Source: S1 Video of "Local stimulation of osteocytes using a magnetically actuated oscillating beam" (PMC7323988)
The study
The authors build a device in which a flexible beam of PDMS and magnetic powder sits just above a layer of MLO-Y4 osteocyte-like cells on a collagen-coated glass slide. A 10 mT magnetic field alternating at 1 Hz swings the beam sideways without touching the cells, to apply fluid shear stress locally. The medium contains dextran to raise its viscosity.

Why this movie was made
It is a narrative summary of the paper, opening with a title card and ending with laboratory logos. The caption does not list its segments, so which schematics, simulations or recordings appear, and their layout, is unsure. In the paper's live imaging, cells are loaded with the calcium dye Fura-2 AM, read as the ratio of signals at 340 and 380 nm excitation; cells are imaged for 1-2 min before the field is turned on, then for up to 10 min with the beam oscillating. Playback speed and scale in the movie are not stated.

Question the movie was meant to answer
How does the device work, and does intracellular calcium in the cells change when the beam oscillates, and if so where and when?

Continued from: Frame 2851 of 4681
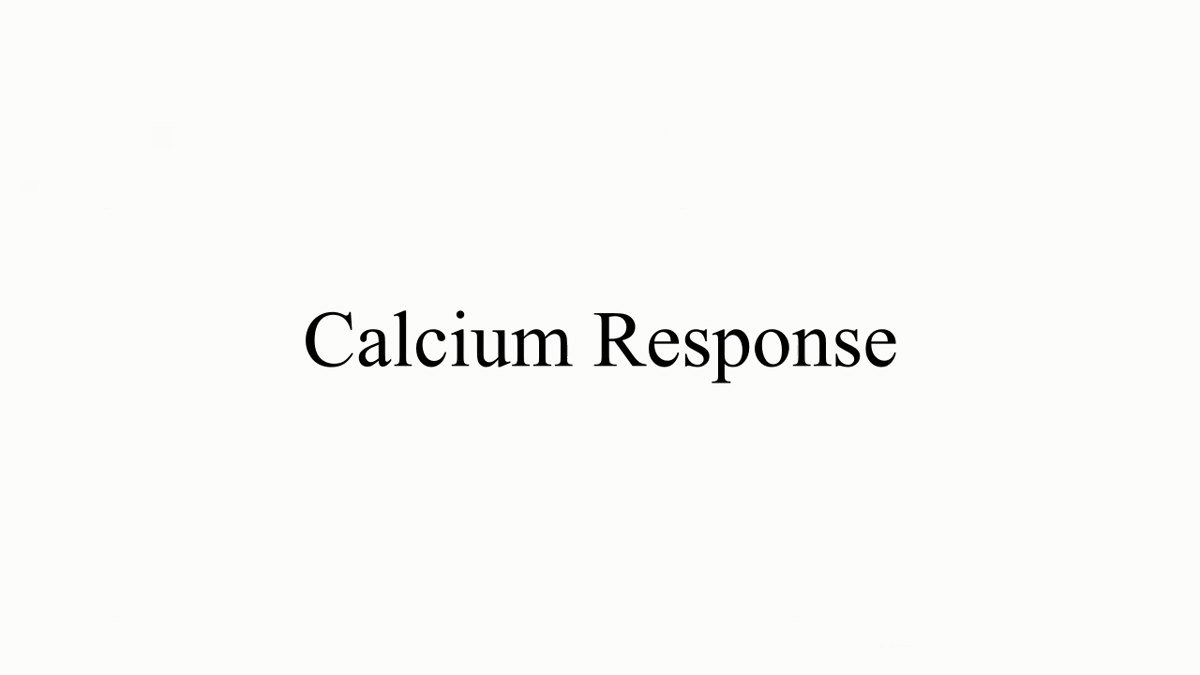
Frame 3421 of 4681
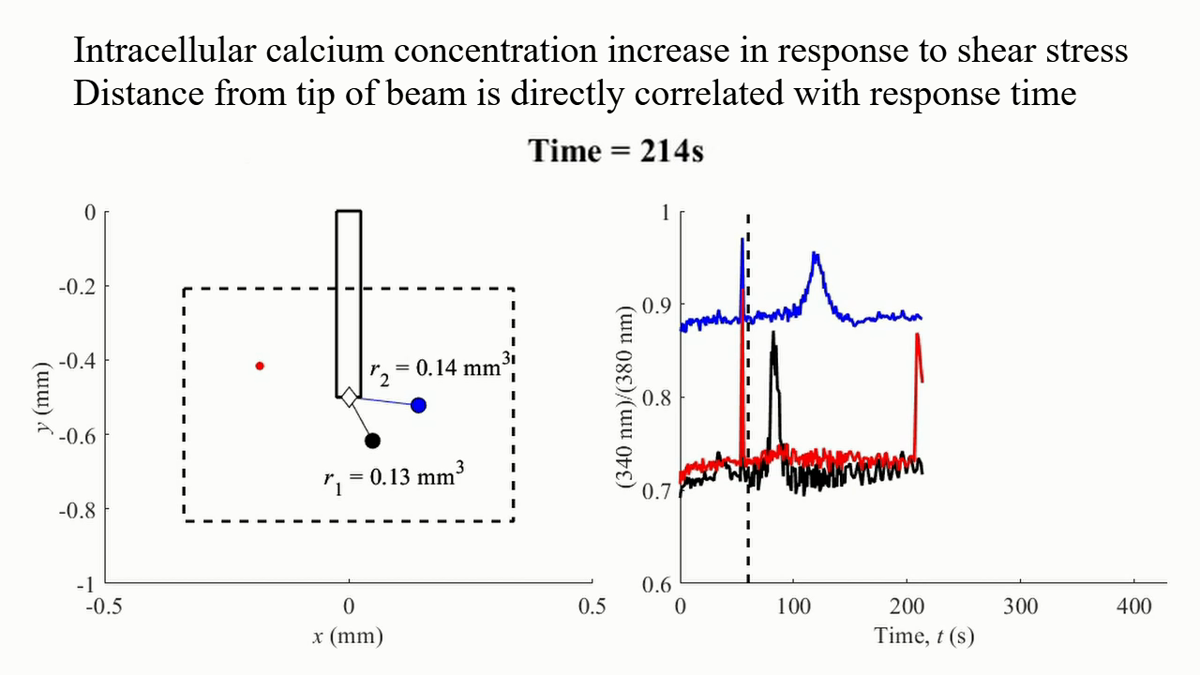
The osteocytes now show calcium transients near the beam, one after another. After the field comes on at 60 s, Fura-2's ratio spikes at about 80 s in the cell 0.13 mm from the resting tip, peaks near 120 s after a slower climb in the one at 0.14 mm, and jumps at about 207 s in the one roughly 0.2 mm away. The first two recover, which argues against lasting membrane damage, though a brief tear that reseals is possible; their pulses suggest store release followed by pump clearance.

These delays are longer than direct channel entry alone would suggest, so accumulated IP3, ATP or gap-junction signalling probably contributes. A 0.01 mm difference cannot explain the nearly 40 s gap between peaks as one steady wave, and three chosen cells prove no general rule. The earliest responder lies beyond the tip, so my low-shear "comparison" cells were not reliably unresponsive.

The pre-field spike at about 55 s, labelled a disturbance, lasts only a few seconds and strikes at least two cells 0.3 mm apart at the same moment, so it is probably an artefact, but a real jolt could have primed the cells.

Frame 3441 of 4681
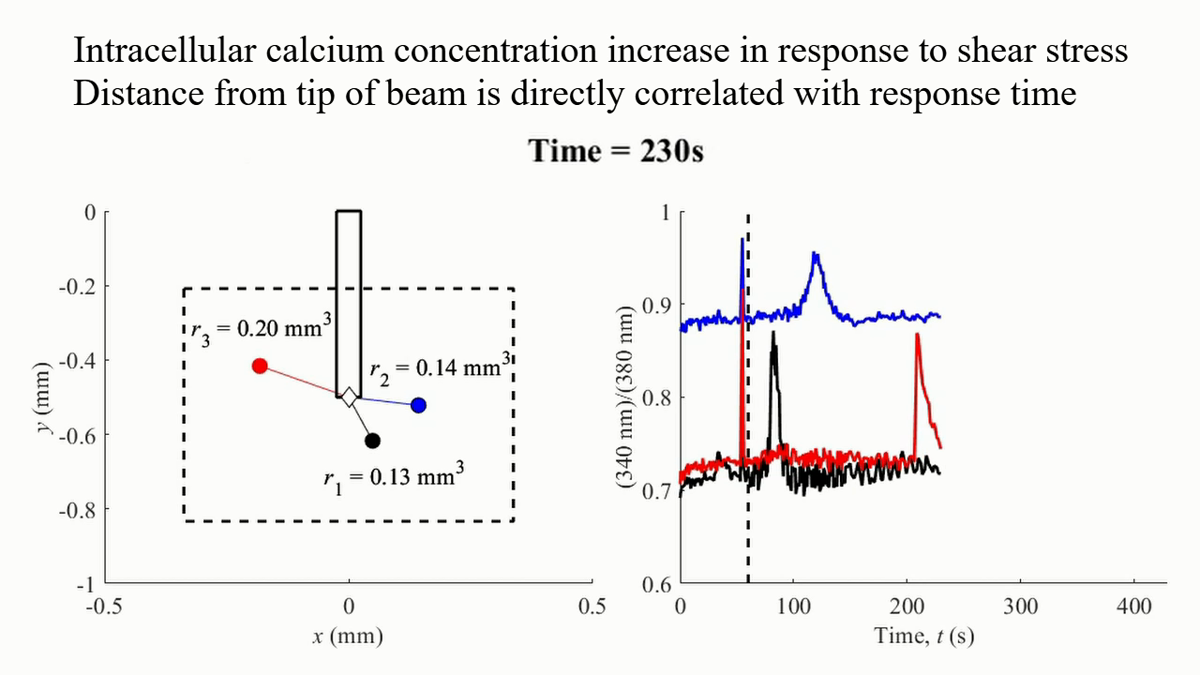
The third osteocyte is now clearing its calcium. Its Fura-2 ratio, which jumped within a few seconds to about 0.87, falls to roughly 0.82 at 214 s, 0.78 at 222 s and 0.745 at 230 s, close to its resting 0.73. A steep rise followed by a decline that slows near rest fits a burst of store release, then removal by SERCA and plasma-membrane pumps. Recovery also argues against lasting membrane damage here, now in all three cells, although bone cells can reseal a torn membrane within 10-100 s (PMC6205812), so a brief injury is not excluded.

The first two stay near baseline, so if the beam is still swinging as described, continued shear is not holding calcium high or retriggering them; channel adaptation or desensitised receptors could explain that.

The three cells respond in order of distance, the last at 0.20 mm almost 150 s after field onset. Slow relay by ATP or gap junctions is possible, but so is a spontaneous transient. All three lie beside or beyond the beam's resting outline.

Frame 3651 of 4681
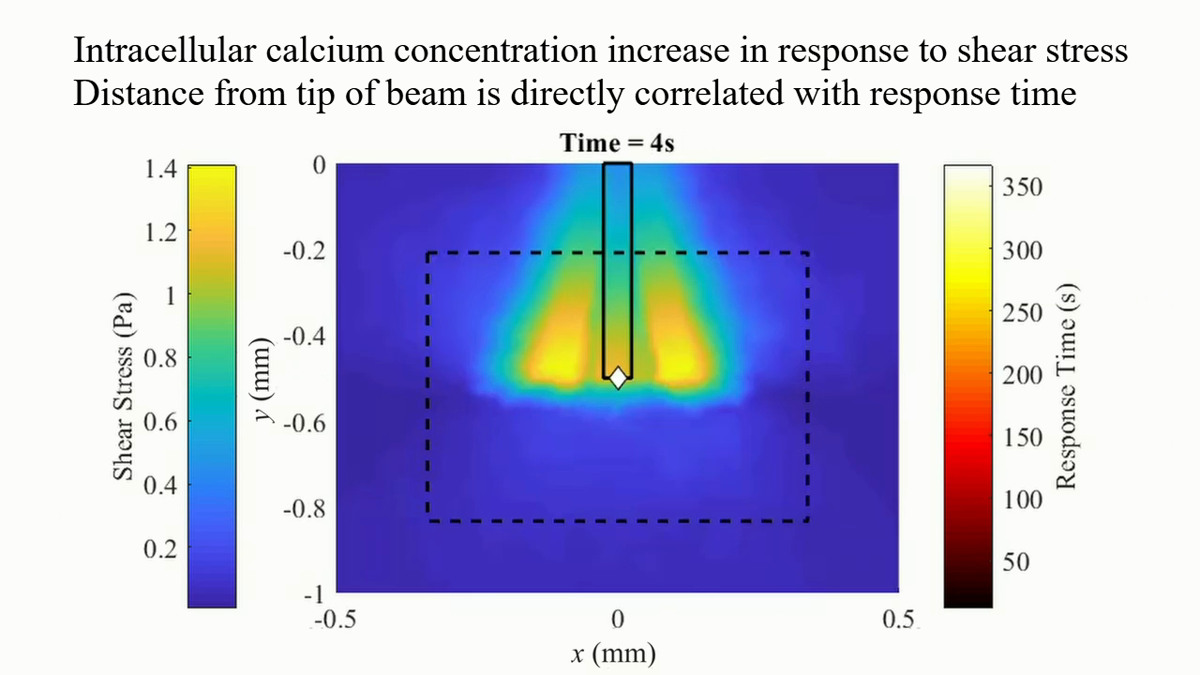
The three osteocytes each fire one large calcium transient, then stay quiet. The third cell's Fura-2 ratio is back near 0.73 by about 250 s, and no cell spikes again through 430 s. The growing ripple in the first cell is too small to call a response; late on, it rises and falls in step with the third cell's, so it is probably the passing beam's shadow. If so, the beam was still swinging, and the silence fits channel adaptation or receptor desensitisation, though emptied stores are possible. Osteocytes loaded within bone can instead spike repeatedly (PMC5859015).

The modelled shear, now apparently summarised as a peak map, complicates the distance story. It is highest, near 1.4 Pa, about 0.1 mm either side of the midline, supporting strong off-midline loading. The first responder's position receives only about 0.2 Pa, whereas the later two lie on steep edges of the high-shear zone, probably at 0.7-1 Pa. Response order therefore does not follow predicted shear, and the third cell need not have relied on relay, as I suggested; cell-to-cell sensitivity may matter.

At 4 s on this new clock, no responding cells are marked yet.

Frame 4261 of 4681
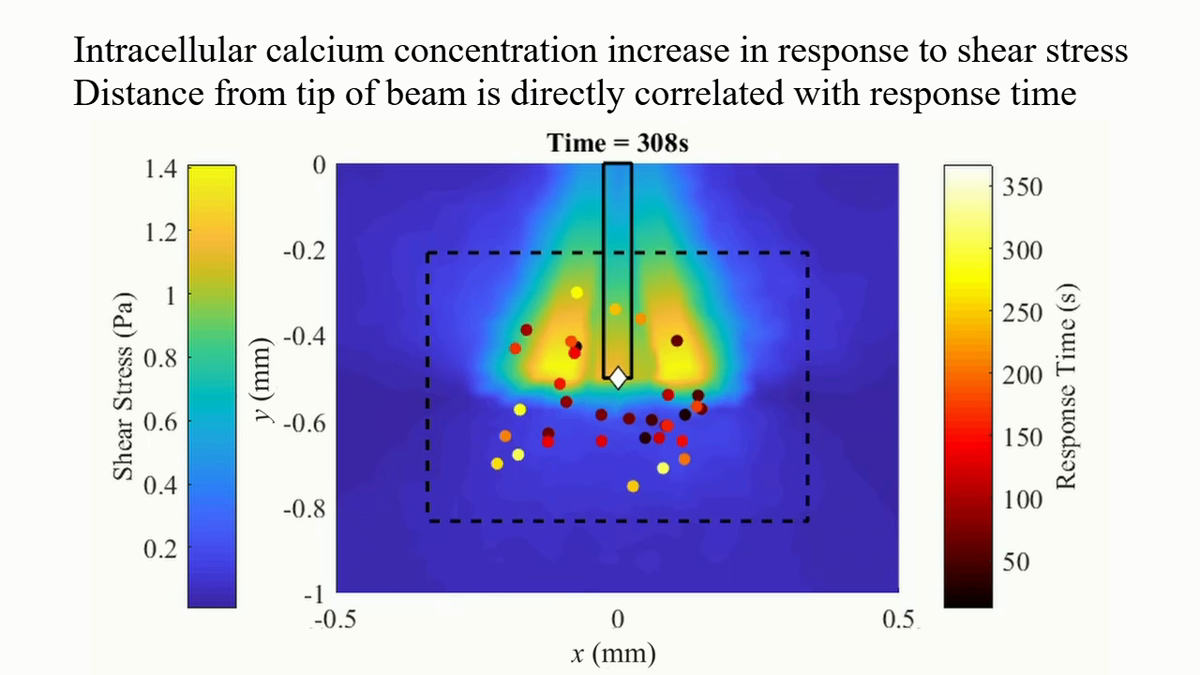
The osteocytes are recruited one by one for about 300 s, slowly outward from the beam's tip. The clock probably starts at field onset, because marks near the three traced cells appear at 20, 48 and 164 s, close to their delays after the field. By 56 s 7 responses are marked, 14 by 108 s and 34 by 308 s. All that join before 160 s lie 0.09-0.2 mm from the tip, while those added after 260 s lie about 0.19-0.25 mm away. The trend is real but incomplete, since the first seven are not the closest and five of them cluster to one side beyond the tip.

Predicted shear alone does not explain this. Many early responders sit below about 0.3 Pa, whereas three cells at or beside the resting beam, at 0.9-1 Pa, wait until 220-276 s. This restores weight to the relay I had played down: ATP accumulating in the stirred medium, or gap-junction signalling, probably recruits cells of differing sensitivity. The spread, about 0.4 µm/s, is far slower than typical intercellular calcium waves.

Two marks, at 88 and 152 s, are only about 4 µm apart, too close for separate cell bodies, so either one cell fired twice or several runs are pooled. Spontaneous transients remain possible without an unsheared control, although responses stay concentrated around the tip.

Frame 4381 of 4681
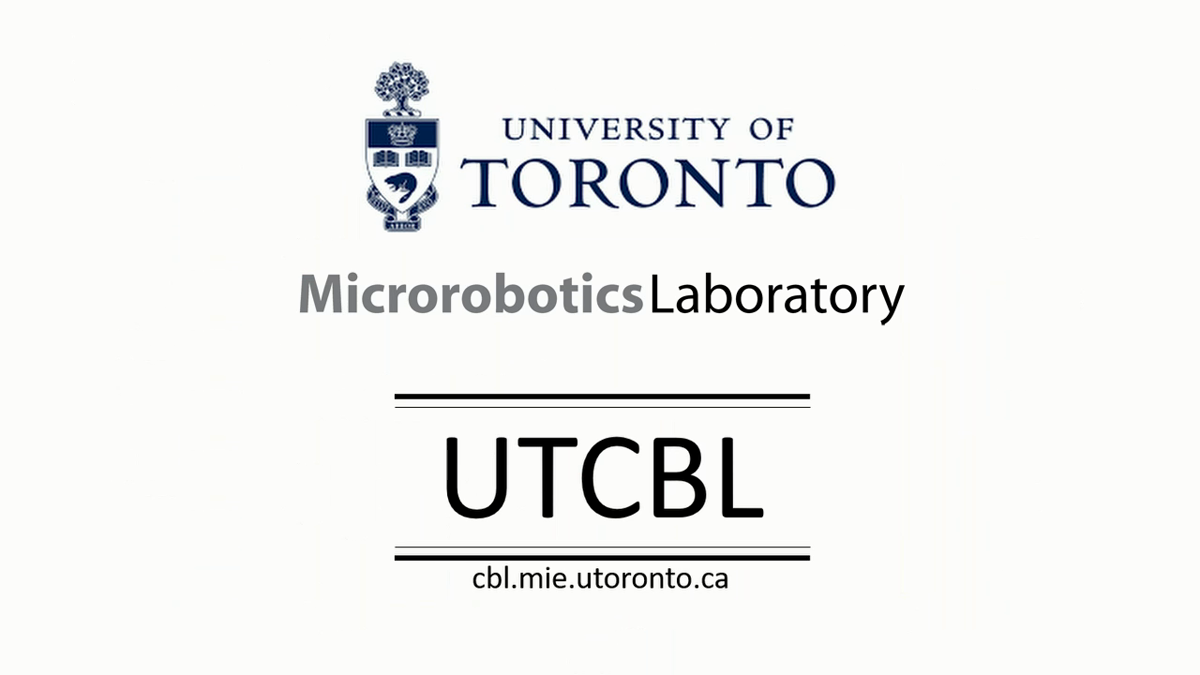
The osteocytes are still being recruited late in the run: five join between 312 and 368 s, bringing the marked total to 39. That is nearly the pace of the preceding 200 s, about six per minute, and only somewhat below the eight per minute at the start, so recruitment is not close to exhausted when the record ends. Two, added by 340 s at about 0.28 and 0.30 mm from the tip, are among the farthest and sit in weak predicted shear, which fits slow ATP or gap-junction relay. Two others lie only about 0.19 mm away, and the last about 0.25 mm away. One of these, beside the beam in nearly 1 Pa, does not join until 352 s, so high shear does not ensure a prompt response.

Late recruitment is therefore not a single outward wave; sensitivity probably varies between cells, and some late rises may be spontaneous. If this is the field seen earlier, most cells never respond, though silent cells are not plotted. The closing logos add nothing further, leaving ATP, gap junctions and direct mechanosensing unseparated without blockers or an unsheared control.

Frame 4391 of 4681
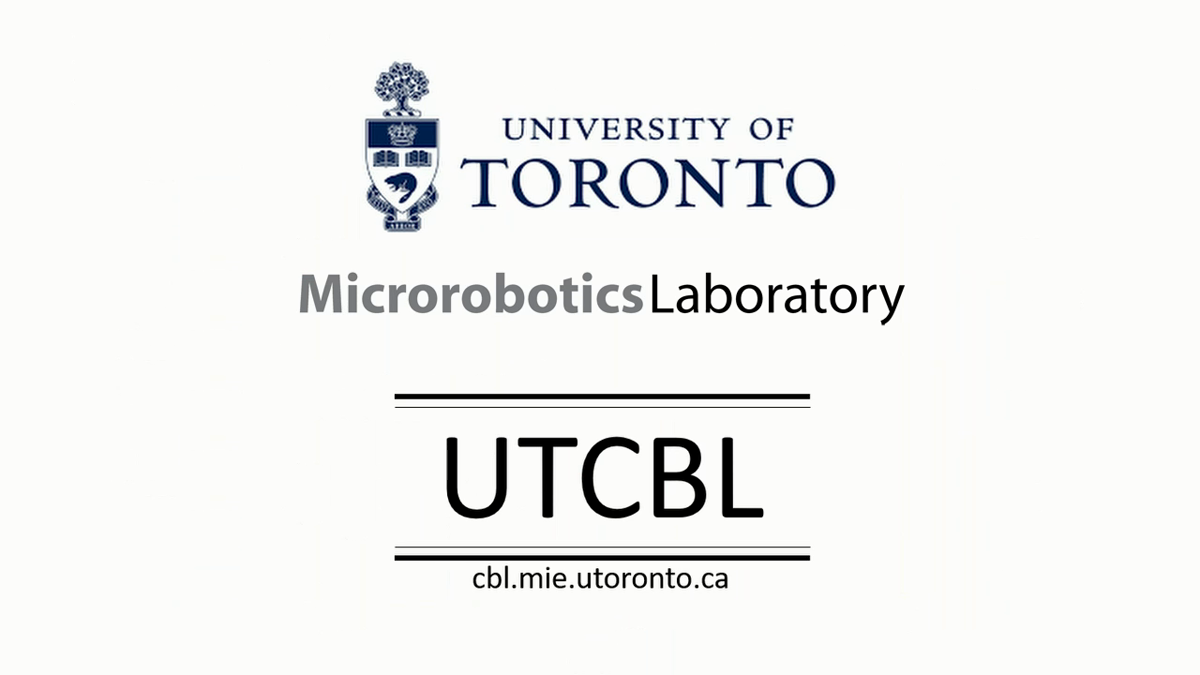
The osteocytes are no longer shown, and the closing logos are unchanged, so this interval adds nothing on calcium, adhesion or recovery. Whether the layer returns to rest once the beam stops also remains unknown, because no recording after the field was turned off has appeared.

The earlier evidence still supports a modest conclusion: after the beam starts, scattered cells near its tip raise calcium at different times, and the three with plotted traces recover. The cause is less certain. If ATP carries the signal, apyrase or purinergic blockers should remove mainly the late, distant responses; gap-junction blockers would test direct coupling. Chelating extracellular calcium or emptying the ER with thapsigargin would help separate entry from store release. A dye that enters only torn cells would test whether a cell pulled by the beam supplies the ATP. A matched layer without beam motion would show how many of the 39 marked responses are spontaneous.

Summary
Osteocytes sense fluid shear, and MLO-Y4 cells stand in for them here. A magnetically driven beam shears the thin, dextran-thickened layer above them. In the model, the tip follows a 1 Hz sine, and shear arrives as pulses about every half second: about 1 Pa at most passes, up to 1.4 Pa about 0.1 mm off the midline, and 0.1-0.3 Pa as the beam reverses. In the live recording nearly all cells stayed attached, probably held by integrins, but one beside the tip was dislodged and carried by the beam.

Fura-2 ratio traces show one main transient in each of three cells after the field came on at 60 s. They peaked near 80, 120 and 209 s, at 0.13, 0.14 and 0.20 mm from the resting tip, then recovered and stayed quiet to 430 s. This fits calcium release or entry followed by pump clearance. On the map's own clock, which probably starts at field onset, marked responses rose from 7 by 56 s to 14 by 108 s, 34 by 308 s and 39 by 368 s, spreading loosely outward at about 0.4 µm/s.

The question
Partly. The mechanics are clear, though shear is modelled rather than measured (frames 891-1551), and the beam in the recording is caught at positions only about one beam width apart (frames 1857-2545), against a modelled swing of about six. Calcium does rise after the field comes on: frames 3421-3651 show ratio transients in three chosen cells, peaking roughly 20 s to 150 s later, and frames 3651-4381 place 39 responses, mostly around and beyond the tip. The on-screen claim that distance correlates with response time holds as a moderate trend (rank correlation about 0.7). Causation is not established: no unsheared control appears, silent cells are not plotted, the baseline is only 60 s, and a disturbance spike precedes the field. The raw images give no calcium ratio; only one cell shows a clear brightening and fading.

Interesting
1. Response order does not follow predicted shear. Some weakly sheared cells beyond the tip respond early, while some near 1 Pa wait over 200 s. This could mean ATP or gap-junction relay, or unequal sensitivity. The mismatch is fairly certain; the cause is not. Apyrase, gap-junction blockers and a motionless-beam control would help.

2. The stimulus is not purely fluid. A cell near the tip is pulled loose, and one close neighbour brightens by about a third as it goes (frames 2505-2545), then fades in the other clip (frames 1865-1985), which was probably recorded afterwards. Injured bone cells release ATP that raises calcium next door (PMC6205812), so a damaged cell could be one hidden source of the relay. The dislodging is certain; the calcium reading is one cell and tentative. A membrane-tear dye and a higher beam would test it.

3. The transients differ in shape. The 0.14 mm cell rests near 0.88, against about 0.72 in the others, and climbs slowly to a smaller peak; the 0.20 mm cell jumps, then decays. Entry, store release and resting calcium may differ between cells, though uneven dye or background could shift the ratio. Three cells make this tentative. Calibrated Fura-2, calcium-free medium and thapsigargin would test it.

4. Each traced cell fires one main post-field transient, suggesting adaptation, receptor desensitisation or store depletion. Yet two map marks 64 s apart in time lie only 4 µm apart, so either a cell fired twice or runs were pooled; 39 marks may not be 39 cells. Rest periods before renewed shear, or an ATP challenge afterward, could test recovery.

